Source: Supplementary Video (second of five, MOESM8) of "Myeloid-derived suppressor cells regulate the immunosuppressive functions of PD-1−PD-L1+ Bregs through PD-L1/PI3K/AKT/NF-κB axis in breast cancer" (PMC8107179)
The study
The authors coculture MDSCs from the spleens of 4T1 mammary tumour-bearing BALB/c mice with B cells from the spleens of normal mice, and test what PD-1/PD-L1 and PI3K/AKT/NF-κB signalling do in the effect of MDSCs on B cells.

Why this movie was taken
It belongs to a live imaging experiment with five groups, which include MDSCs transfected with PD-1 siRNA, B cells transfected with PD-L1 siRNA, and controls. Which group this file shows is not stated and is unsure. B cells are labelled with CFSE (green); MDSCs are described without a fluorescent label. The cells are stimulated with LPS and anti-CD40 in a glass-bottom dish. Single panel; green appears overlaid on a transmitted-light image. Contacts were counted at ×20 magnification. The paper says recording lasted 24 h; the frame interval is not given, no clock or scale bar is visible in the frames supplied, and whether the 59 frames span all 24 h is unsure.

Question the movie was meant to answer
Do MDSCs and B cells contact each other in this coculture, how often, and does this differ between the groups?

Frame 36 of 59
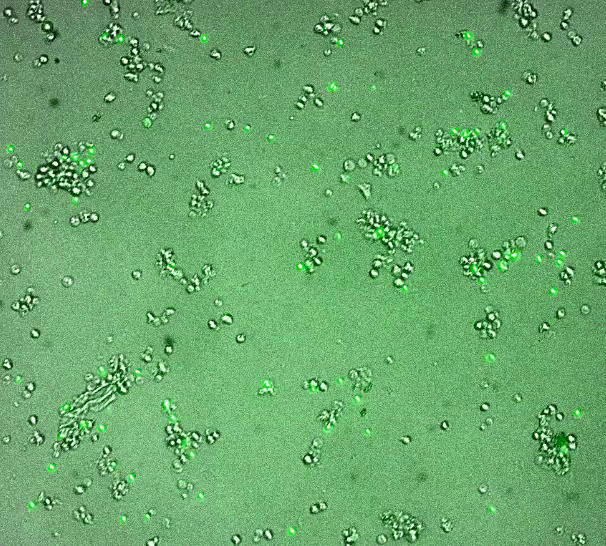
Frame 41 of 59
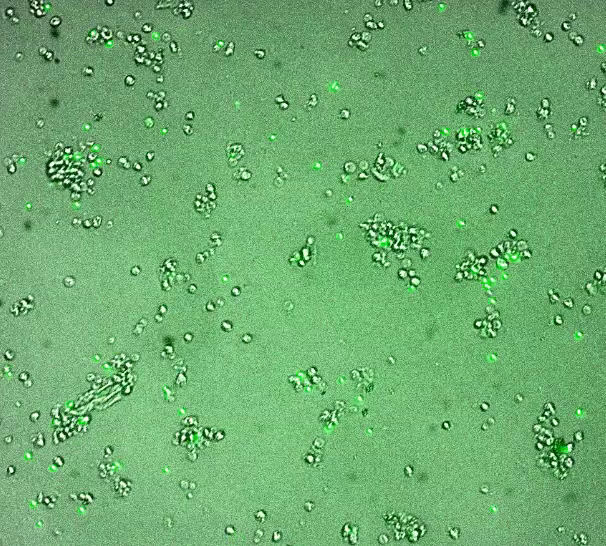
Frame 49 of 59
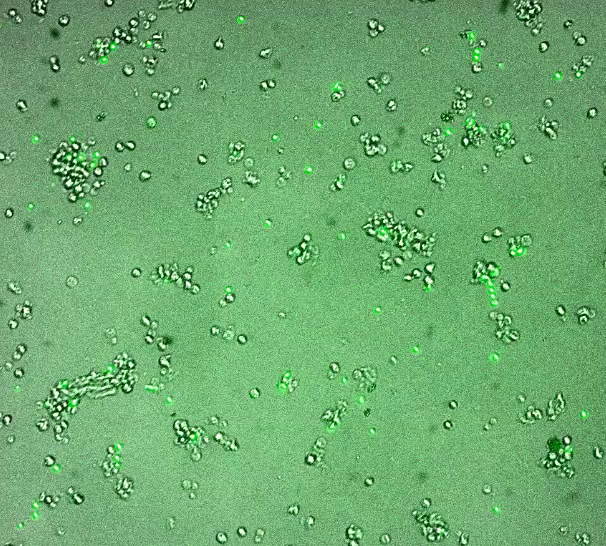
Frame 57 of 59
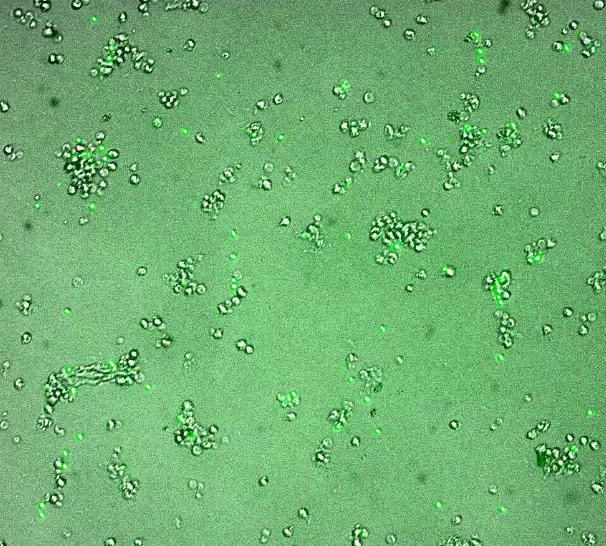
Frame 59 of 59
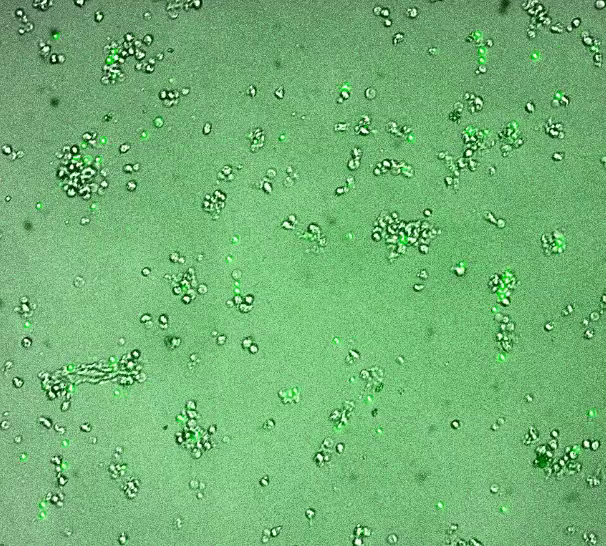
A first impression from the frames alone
Drifting B cells stop one after another in a nearly straight file across the drift, most with no visible partner. Seen: several CFSE-positive B cells that were drifting stop at separated points along one line that crosses the drift. They creep along that line towards an anchored B cell where unlabelled cells gather. Random settling on glass would not favour a line, and most of these cells touch no visible cell. Inference: a thin strand invisible in transmitted light (extracellular DNA, a matrix fibre, a membrane tether or retraction fibre, or a scratch in the glass) may be catching them. If so, some B-cell capture would depend on a physical trap rather than on a receptor contact with an MDSC. A stagnation line in the flow is the main alternative.

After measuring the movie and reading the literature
Four drifting B cells halt in a file
Late in one movie, four of four tracked B cells drifting into one spot stop drifting sideways and end in a straight file above an attached unlabelled cell; an unseen thread could hold them, but none is visible and a pocket of slow flow is not ruled out.

Two tests went against the claim, and come first. A search for arrests lying in one strip found no more than random placement gives, although it was weak and missed one of the four cells. Drift-corrected medians show no thread. Beads and stains, which would decide the cause, are not available.

What is seen is smaller but real. Most loose cells in this coculture drift left at about 25-30 pixels per frame. From frame 41, four of four green cells tracked into one place lose their sideways motion and end in a file at x~226, between an upper clump and a small cell fixed to the glass. In eight of eight frames from 51 to 58 the file fits a line to about 2 pixels, with only three or four cells in each fit. Three of the four halt within 23 pixels at the upper end. Two then measurably slide down at about 4 pixels per frame. So the reader's separate stopping points along a line are mostly made by later sliding. One unlabelled cell clearly halts at the lower end, and two more appear to, so the effect is not special to B cells.

For a physical hold: two of two tracked green cells crossed the place before frame 36, against none of four from frame 41. One green cell 15-30 pixels lower kept its speed while the file was present. Shortly before the first halt an unlabelled clump leaves the fixed cell, stretches and climbs to the upper clump. A trail left by it would fit the timing.

Against it: the earlier green cell at the halt point slowed as it crossed, and a pale unlabelled cell almost stopped just beyond, so slow flow near these clumps may be older than the file. Cells were also held in the lower band at earlier times. The clump climbed 8-17 pixels to the side. The sliding needs no more than the downward drift, although that drift was measured from six steps, partly of the same cells. In the only other movie that tests it, MOESM11, no file forms.

The paper's Fig. 3 and video legend count contacts and do not mention this; its text was read in passages. The nearest work opened concerns neutrophil tethers and slings; traps that hold cells and MDSC traps are also known. What is new is one sequence of four cells. Its cause and the maker of any thread are untested.

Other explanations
1. Local slow or stagnant flow near the clumps and attached cells: about 0.3. For: earlier green and pale cells slowed there, unlabelled cells also halt, sliding follows the downward drift, and that drift is larger late (6.3, n=6 steps, against 2.0, n=25). Against: cells lose 20-40 px/frame of sideways motion within a frame or two, and one cell 15-30 px lower keeps full speed. Not excluded without beads.
2. Separate adhesion to glass falling in line by chance, then chain growth: about 0.2. For: 43 arrests in the movie and no excess in the strip test. Against: 3 of 4 halt within 23 px and two of these then slide at nearly constant x.
3. A fixed scratch or fibre present throughout: about 0.03. Two green cells cross earlier, and none is seen in the f1-30 median.
4. Stage shift, repeated frames or compression: rejected as the cause (shift corrected; main frame differences steady at 20.6-24.8).
5. B-cell chemotaxis to the attached cell: about 0.02 as the main cause; it may add to the slide.

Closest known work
NEAREST, opened: PMC4928115 (passages). Neutrophils rolling at high shear pull tethers 2-30 um long that can become slings; it cites slings as self-adhesive substrates. Same, if a thread exists here: a thin myeloid thread bears load in flow. Different: P-selectin at 10 dyn/cm2, single rolling neutrophils, no B cells. 
PMC5293257 (opened): K562 cells adhere to coated neutrophil extracellular traps through integrins, reduced by DNase. Same: trap material holds other cells. Different: static coating, leukaemia line.
PMC12657375 (opened): PMN-MDSC can release extracellular traps; no B-cell capture in the passages read.
PMC5788888 (abstract) and PMC8652262 (abstract opening): not opened; nanotubes among myeloid cells, and traps acting on T cells.
LEFT AS NEW: only the live sequence, four B cells held and filed between unlabelled clumps, at one site. No paper among eight title/abstract searches showed it; that is not proof of absence.

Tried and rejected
Collinear-arrest strip test: no excess against uniform placement (385 of 500 runs reach 3) or jitter (398 of 500); low power. Thread search in medians: negative. Repeat in MOESM11: negative. Stage shift as cause: rejected. Tracker identities after f56 are swapped, so whole-track mean speeds (2.5 and 1.6 px/frame) were not used. Not possible here: beads, stains, DNase, a real time scale. The tool budget of 40 calls was spent, so no further test was run for this revision; the changes come from rereading the existing results.

